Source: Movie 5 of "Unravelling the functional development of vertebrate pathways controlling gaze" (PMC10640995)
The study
The authors use ex-vivo head preparations of lampreys at different stages, with brain, eyes and otic capsules exposed, to test which gaze-controlling pathways are functional at each stage, using video eye tracking, electrophysiology and tracer injections.

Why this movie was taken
It tests mechanical stimulation of the labyrinth, complementing electrical stimulation of a vestibular nucleus. A small window is cut in the otic capsule and a thin glass capillary on a micromanipulator (lower left) is pushed gently against the labyrinth membranes. The animal is a sea lamprey larva longer than 60 mm, probably the 67 mm larva of the matching figure. It is filmed through a stereo microscope; there is no fluorescent marker. The coloured dots appear to be DeepLabCut tracking labels; labels are placed on the eye, and sometimes on the preparation to correct for drift. Which dot is which is not stated. The inset, blank at first, holds a red trace, presumably tracked position over time, without axes. Frame interval and scale are not given.

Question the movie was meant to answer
Does the eye move when the labyrinth is pressed, and if so, when and how, relative to the rest of the preparation?

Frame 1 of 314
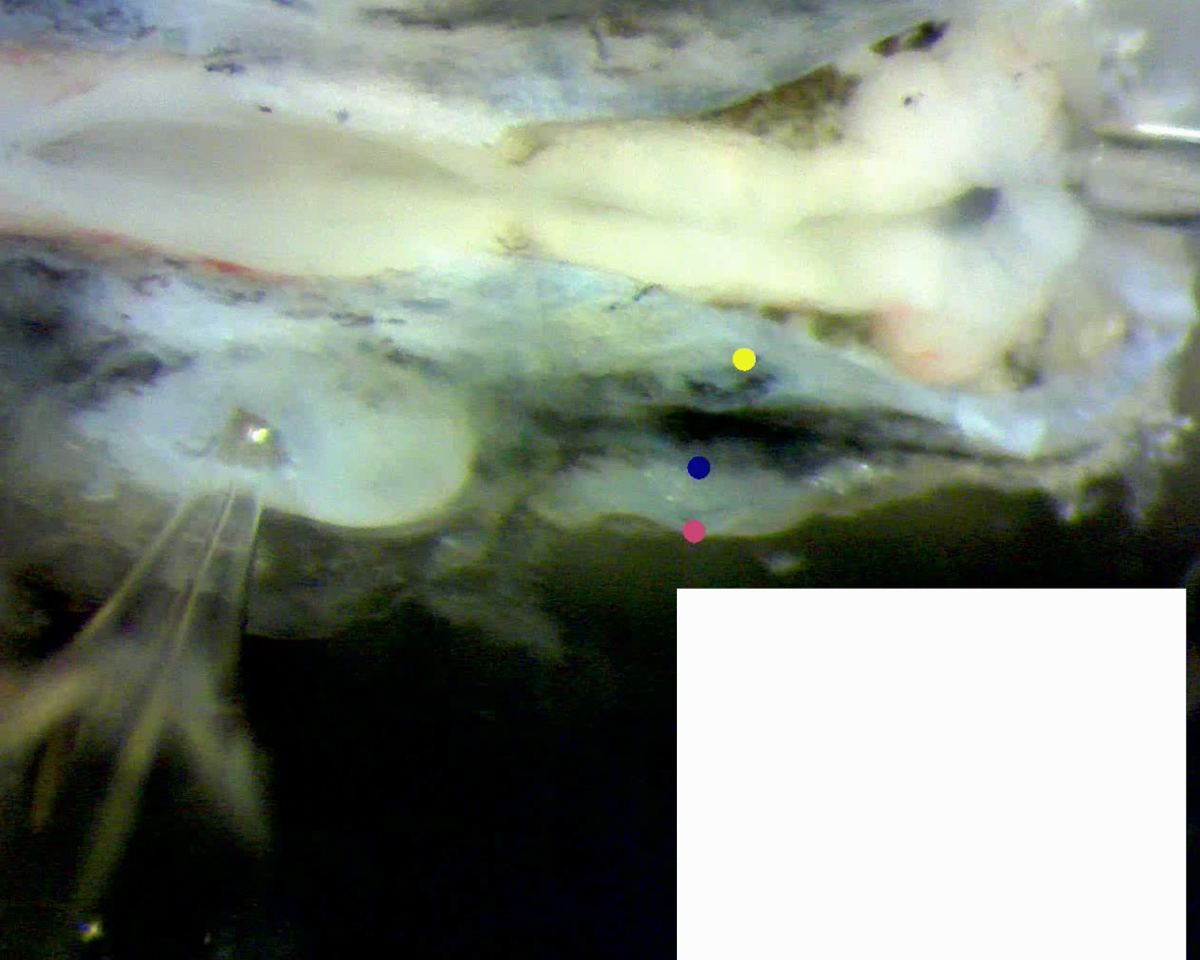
The exposed head of this larval sea lamprey keeps a possible vestibulo-ocular pathway together: labyrinth, brainstem and eye. The hindbrain opens over the fourth ventricle, the brain continues forward to the rounded forebrain lobes, and the pale oval otic capsule lies beside the hindbrain with the eye region ahead of it. In lampreys, labyrinthine hair cells convert fluid motion or otolith displacement into signals in the eighth nerve. Octavomotor nuclei in the hindbrain relay these to oculomotor, trochlear and abducens motoneurons, whose muscles counter-rotate the eye when the head moves. The larval eye is still immature and lies under skin, so a response here would suggest that this reflex arc works before image-forming vision is mature.

Pushing on the labyrinth membranes should deflect hair bundles without moving the head, engaging the natural sensor that electrical stimulation of a vestibular nucleus bypasses. The capillary already reaches the small window in the capsule, but one frame cannot show whether it is pressing. Two tracking points lie on what is probably the eye and its outer edge, and a third on tissue nearer the brain, possibly as a drift reference. With the trace still blank, I take this as the resting position; later eye movement must be separated from passive tugging of the tissue.

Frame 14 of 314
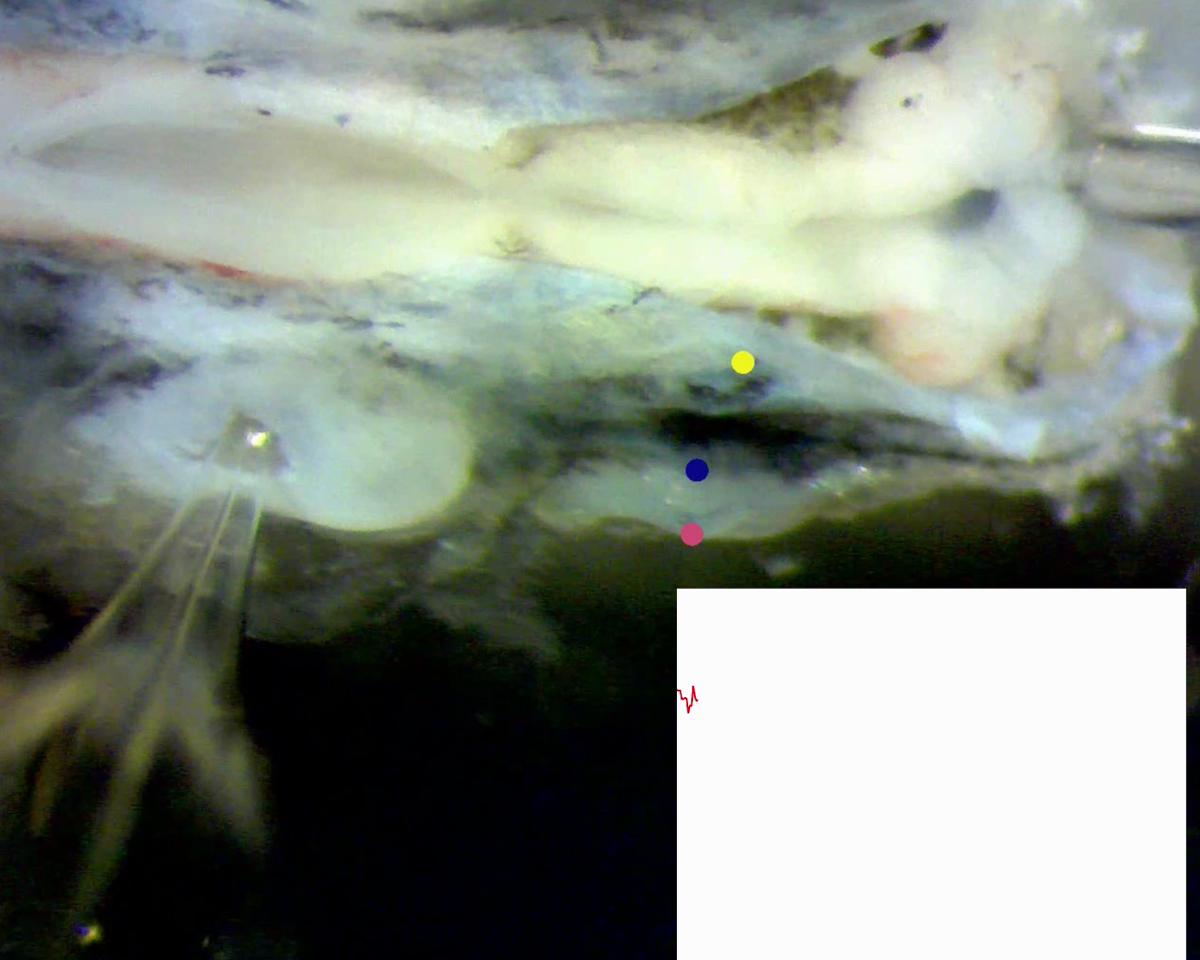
The eye makes no detectable movement of its own, so the vestibulo-ocular pathway shows no visible motor output yet. The eye, the tissue nearer the brain, the hindbrain, the otic capsule and the capillary all shift outward by a similar amount and keep their spacing, while the forebrain moves only about half as far and the snout less. The head is therefore swinging slightly about its front end, as a preparation held or leaned on would, rather than extraocular muscles turning the eye.

The capillary tip stays in place within the capsule window and the membranes around it do not visibly indent. Hair cells are therefore probably not receiving a new push, though a steady light contact cannot be excluded, and the slow swing itself might move labyrinthine fluid a little. The trace has begun with a brief dip and rebound, but with no matching eye rotation I read this as baseline jitter in the tracking. The shared shift also shows why a reference on the preparation is needed: a true reflex should move the eye relative to that tissue.

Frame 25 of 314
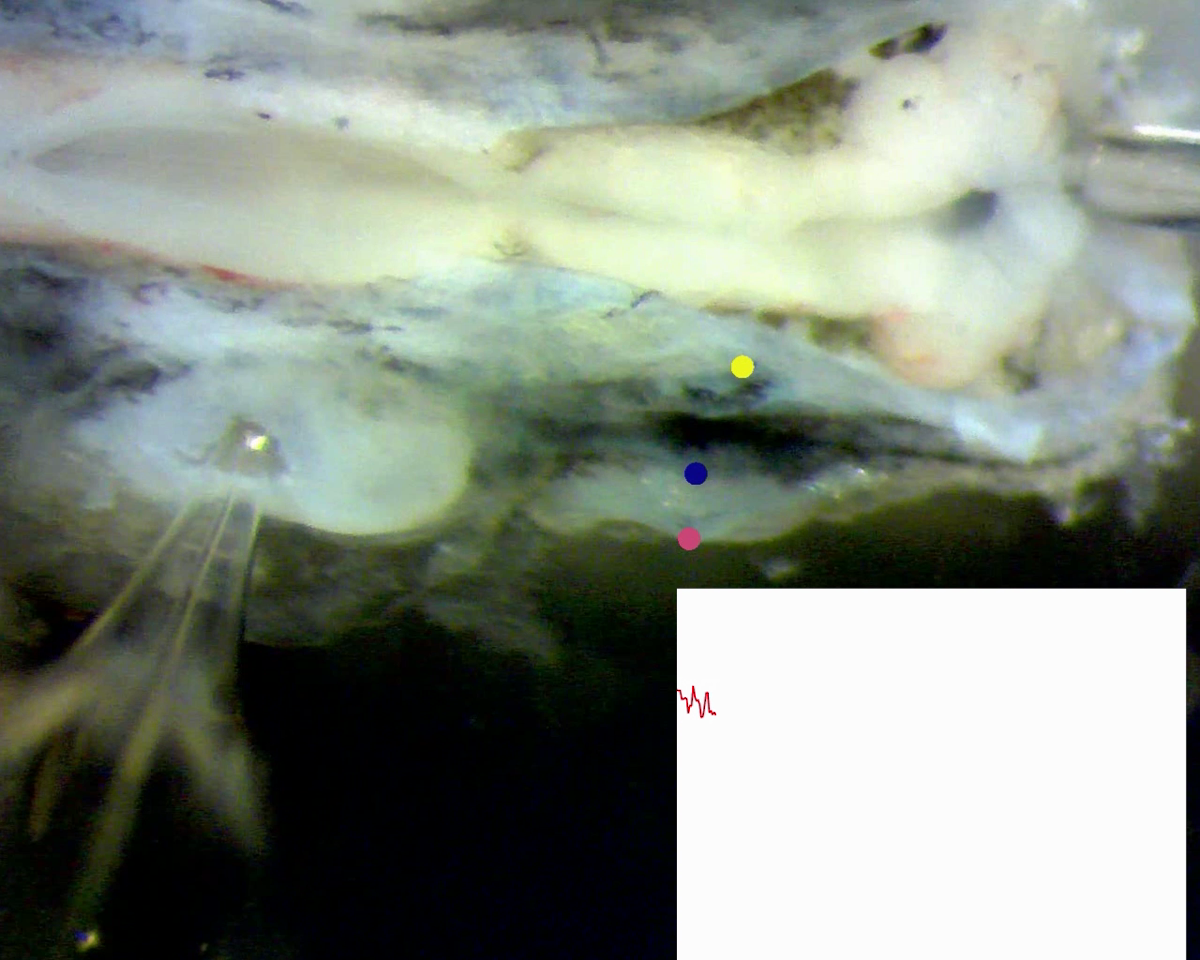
The vestibulo-ocular pathway still shows no visible motor output. The eye, its outer edge and the tissue nearer the brain slide outward by a similar small amount, with almost no change in spacing, and the hindbrain and otic capsule move the same way. Contracting extraocular muscles should instead turn the eye against its surroundings. The snout again moves least, so the head keeps swinging outward about its front end.

The membranes at the window do not visibly dimple and their reflection stays the same size, so the labyrinth is probably not being pressed harder yet. In the last frames, however, a reflection on the capillary's shaft begins to move outward slightly faster than the capsule, so the capillary may be starting to move. The trace keeps wavering and ends slightly lower, but without eye rotation this fits tracking jitter better than a reflex or a spontaneous eye movement. This stretch serves as a baseline: an evoked response would need to exceed these fluctuations and shift the eye relative to nearby tissue.

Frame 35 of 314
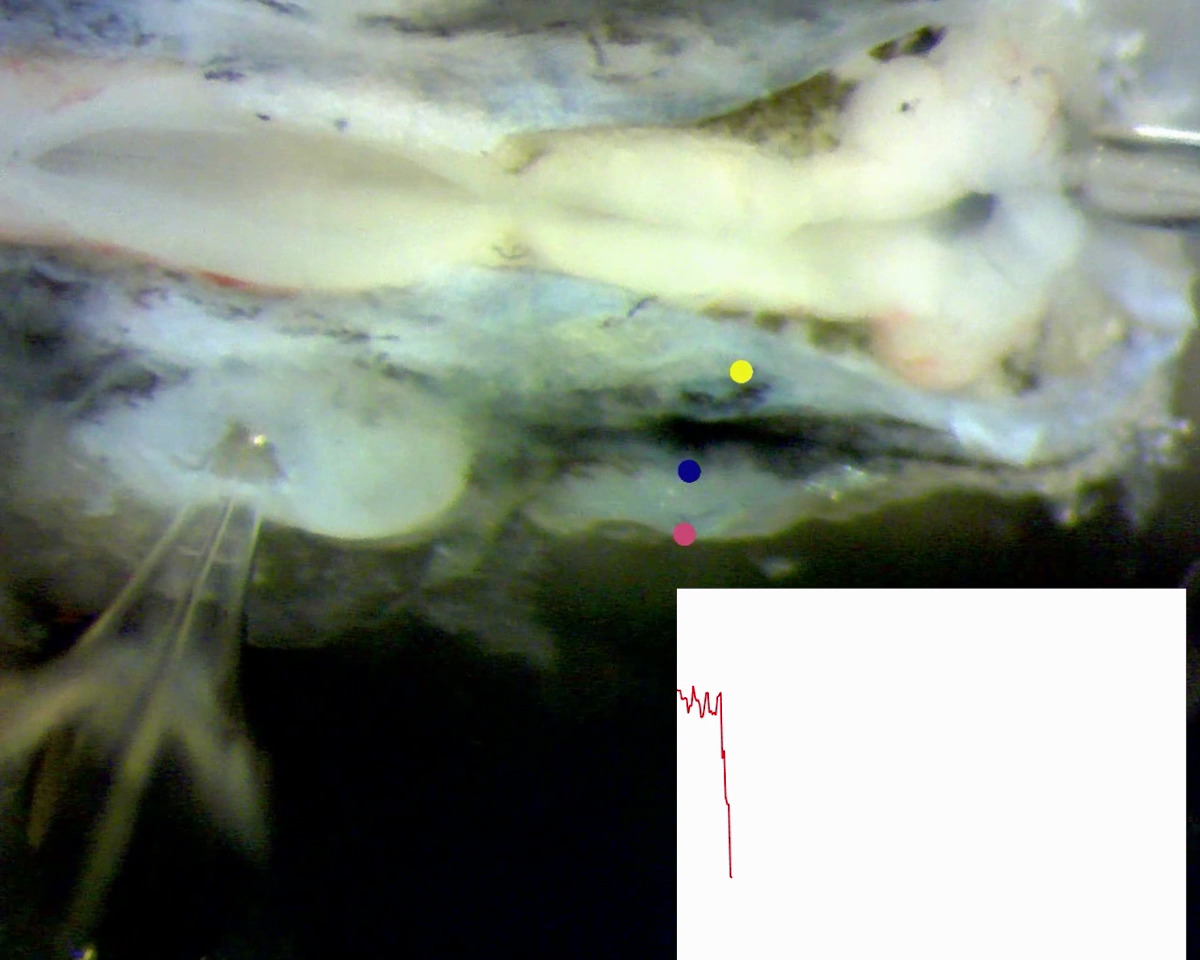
The labyrinth is probably being pressed now, and the side of the head deforms around it. A reflection on the capillary's shaft moves outward beyond the capsule, the bright reflection in the window shrinks to about a third, and the capsule begins to move outward relative to the brain at nearly the same moment that the trace starts its steep fall, far beyond its baseline wavering.

Most of the eye does not join this. Specks on its surface travel outward only as far as the brain, while the tissue nearer the brain moves outward more than twice as far, so the gap between them narrows mainly because the tissue moves. The eye's outer margin is the exception: it pulls inward, most strongly toward the front of the eye, against the outward movement of everything around it. Deflected hair cells could do this by exciting octavomotor neurons, which in lampreys project to the oculomotor nucleus (PMC9365791), and through them extraocular muscles. A thin tissue edge rolling as the head is pushed could look the same.

The backward shift of the eye is matched by the capsule and the nearby tissue, so it says nothing about a particular muscle. Because the capsule and the trace start to change almost together, the reflex latency cannot be read.

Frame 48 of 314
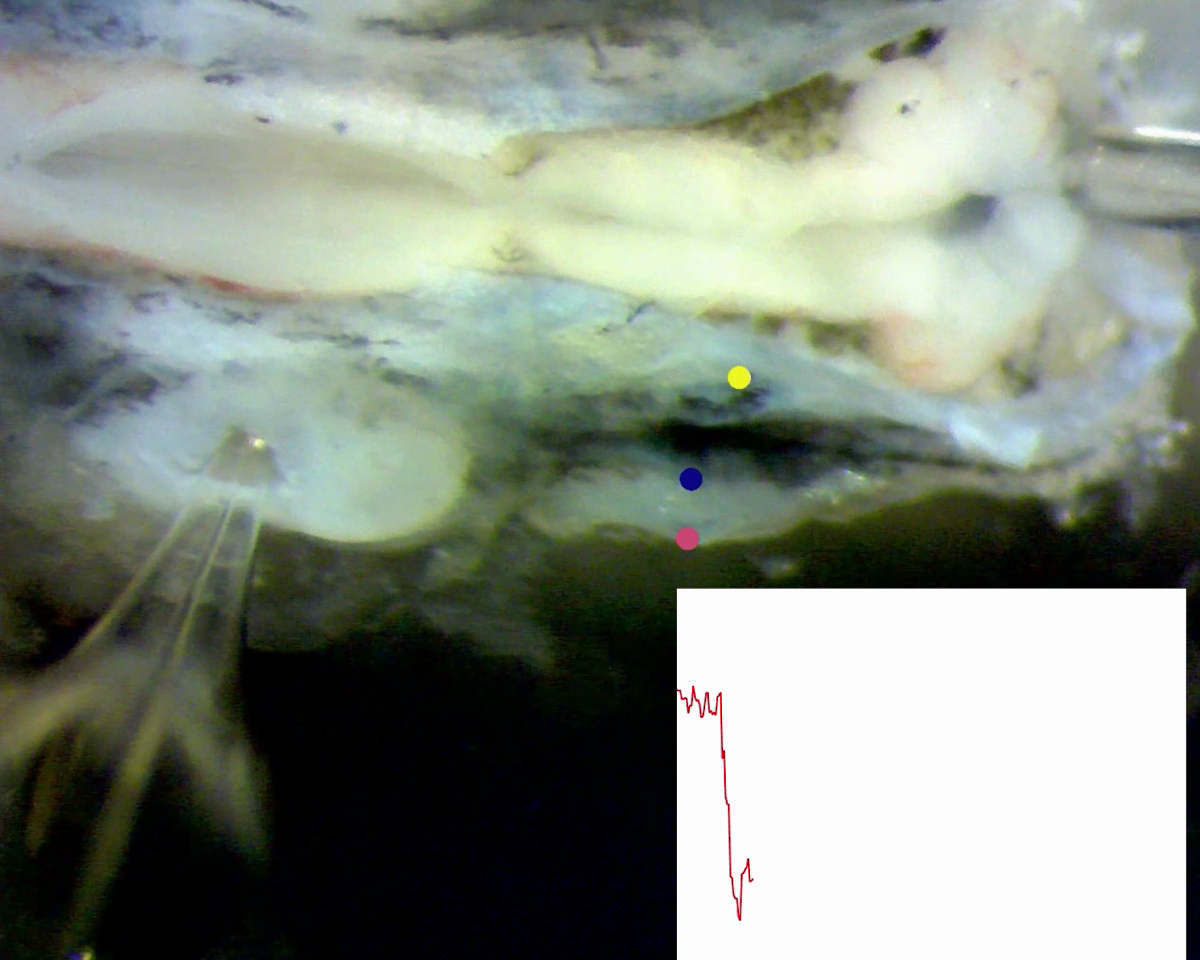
The eye's outer margin reaches its greatest inward displacement near frame 40 and then eases slightly outward, while the pressure on the labyrinth seems to be maintained. The window stays dark with only a small reflection, as it became at onset, and the capillary shaft stays shifted outward. The trace bottoms out near frame 39, rebounds by about a fifth to a quarter of its drop and stays well below baseline.

The brain, capsule and eye surface all move outward by similar amounts over the interval, and the tissue nearer the brain somewhat more. The eye surface therefore does not regain its spacing from that tissue. The rebound reflects mainly the eye labels settling outward, and at most a partial relaxation at the margin.

Hair cells under continued pressure could adapt partly while afferents keep firing, holding extraocular muscle contraction above rest after an early peak. However, steadily deformed tissue that creeps would look similar, so the movement on release remains the useful test.

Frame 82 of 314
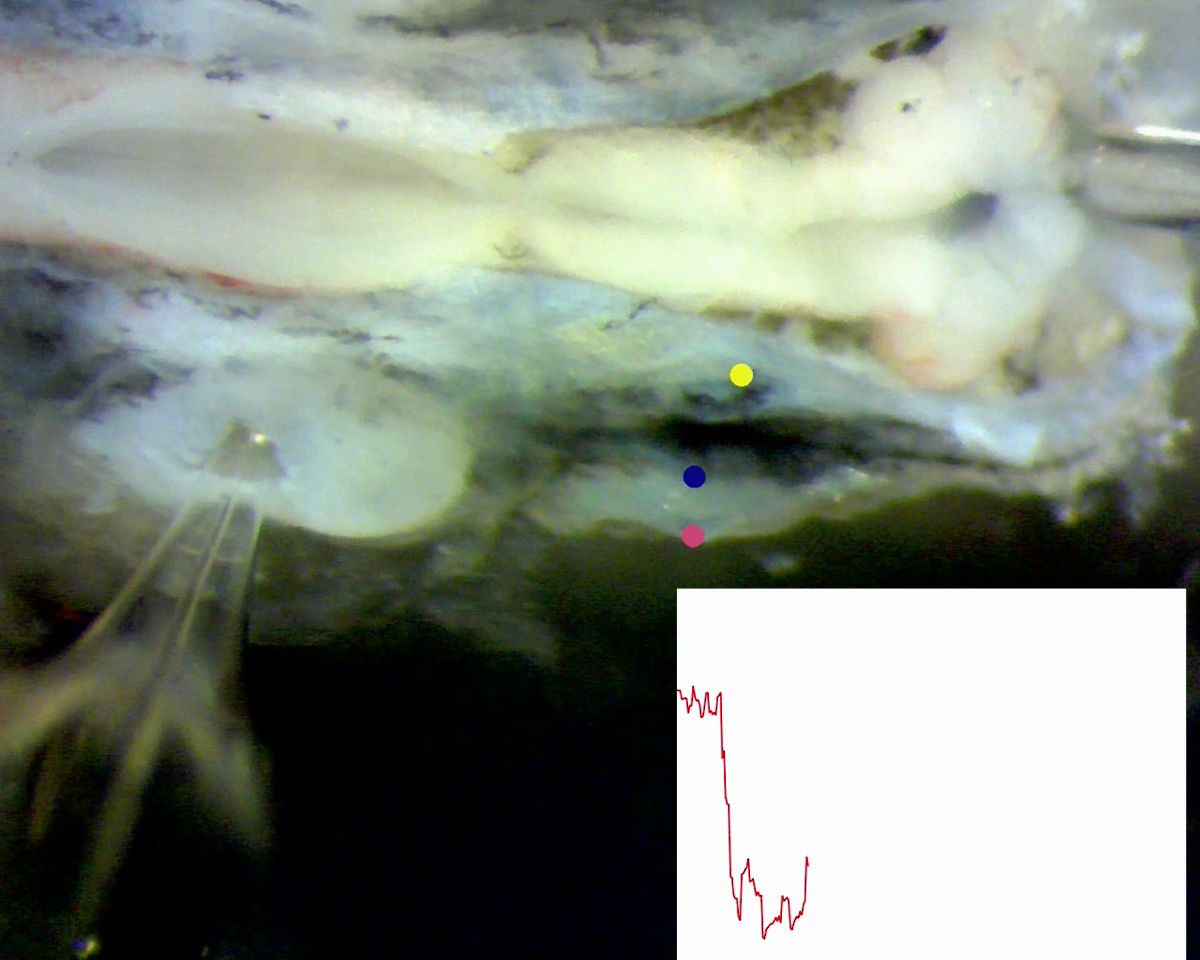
The changed relation between the eye and nearby tissue is held, so any vestibulo-ocular response would be tonic, but a steady push on the tissue explains most of it. The trace dips slightly below its first trough, hovers low, then climbs sharply at the end to about the level of the earlier rebound. The whole side of the head reaches its most outward position near frame 60, with the capsule and nearby tissue displaced about a third to a half farther than the brain, and then swings back inward.

The eye surface stays within a small distance of its resting position relative to the brain throughout. The tissue label also rides a little farther out than the pigment beside it, so the trace shows roughly twice the gap change that the tissue itself makes.

The window stays dark with its smallest reflection until about frame 80, as expected if the labyrinth remains pressed, and the capillary shaft starts back inward just before the trace climbs. Continued afferent drive could hold the eye steady against the displaced tissue, but loose coupling between eye and tissue would do the same. The front of the outer margin pulls inward again at the end, without a clear cause.

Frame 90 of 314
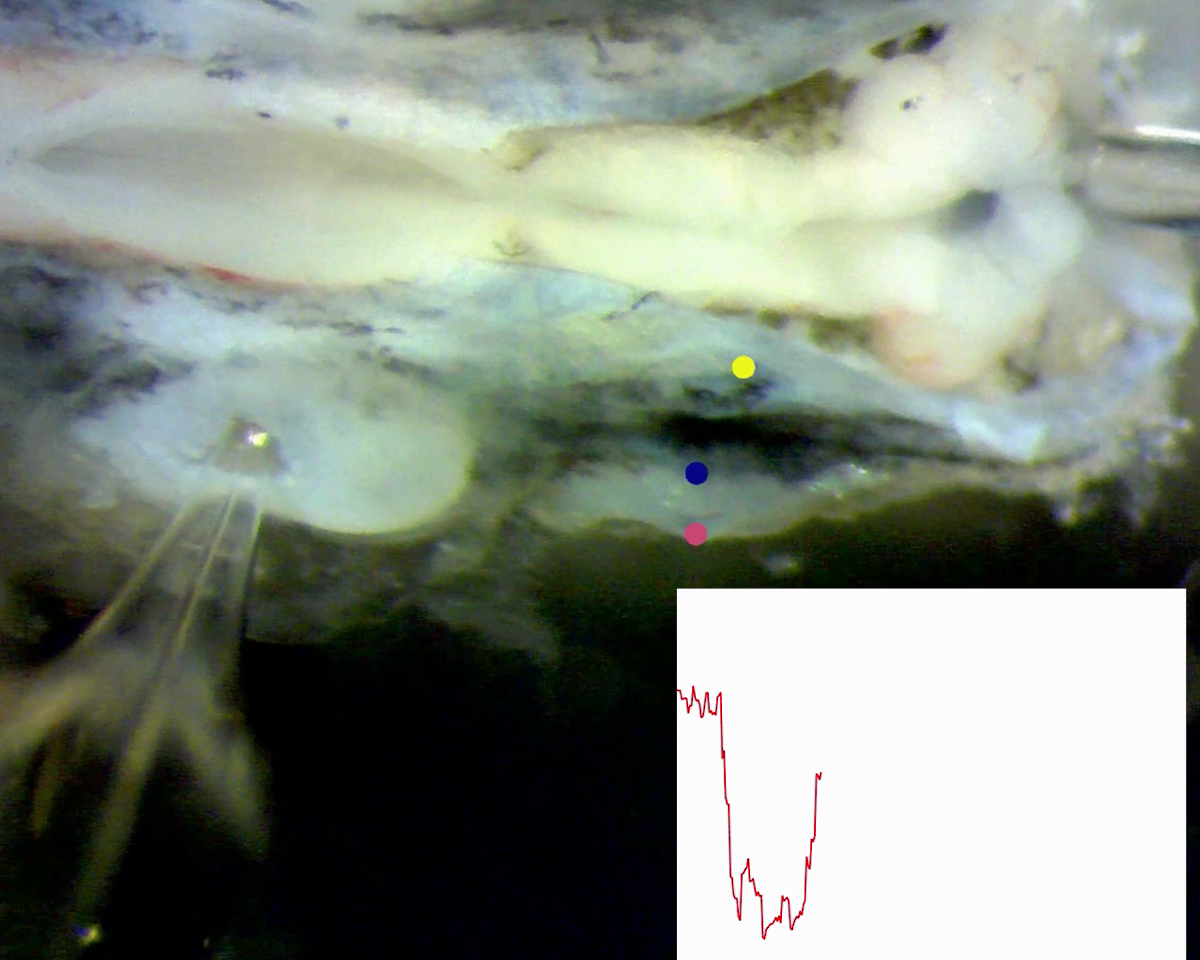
Pressure on the labyrinth is probably easing, and the tissue beside the eye springs back. The capillary shaft moves inward by more than twice as much as the capsule, and the bright reflection in the window regains its starting size. The trace climbs quickly, recovers roughly two-thirds of its drop, then pauses short of baseline.

The gap between the eye and the tissue nearer the brain reopens mainly because that tissue moves inward about twice as far as the eye surface. The otic capsule also moves inward more than the eye, and the brain least. This is the reverse of the outward shift at onset, as expected of elastic tissue being released. All of these parts also shift slightly forward together.

Less hair-cell deflection would lower afferent drive and let extraocular muscles relax, and the outer margin does move back outward relative to the brain. The eye surface itself hardly changes its place relative to the brain, so this recovery is weak evidence for the reflex.

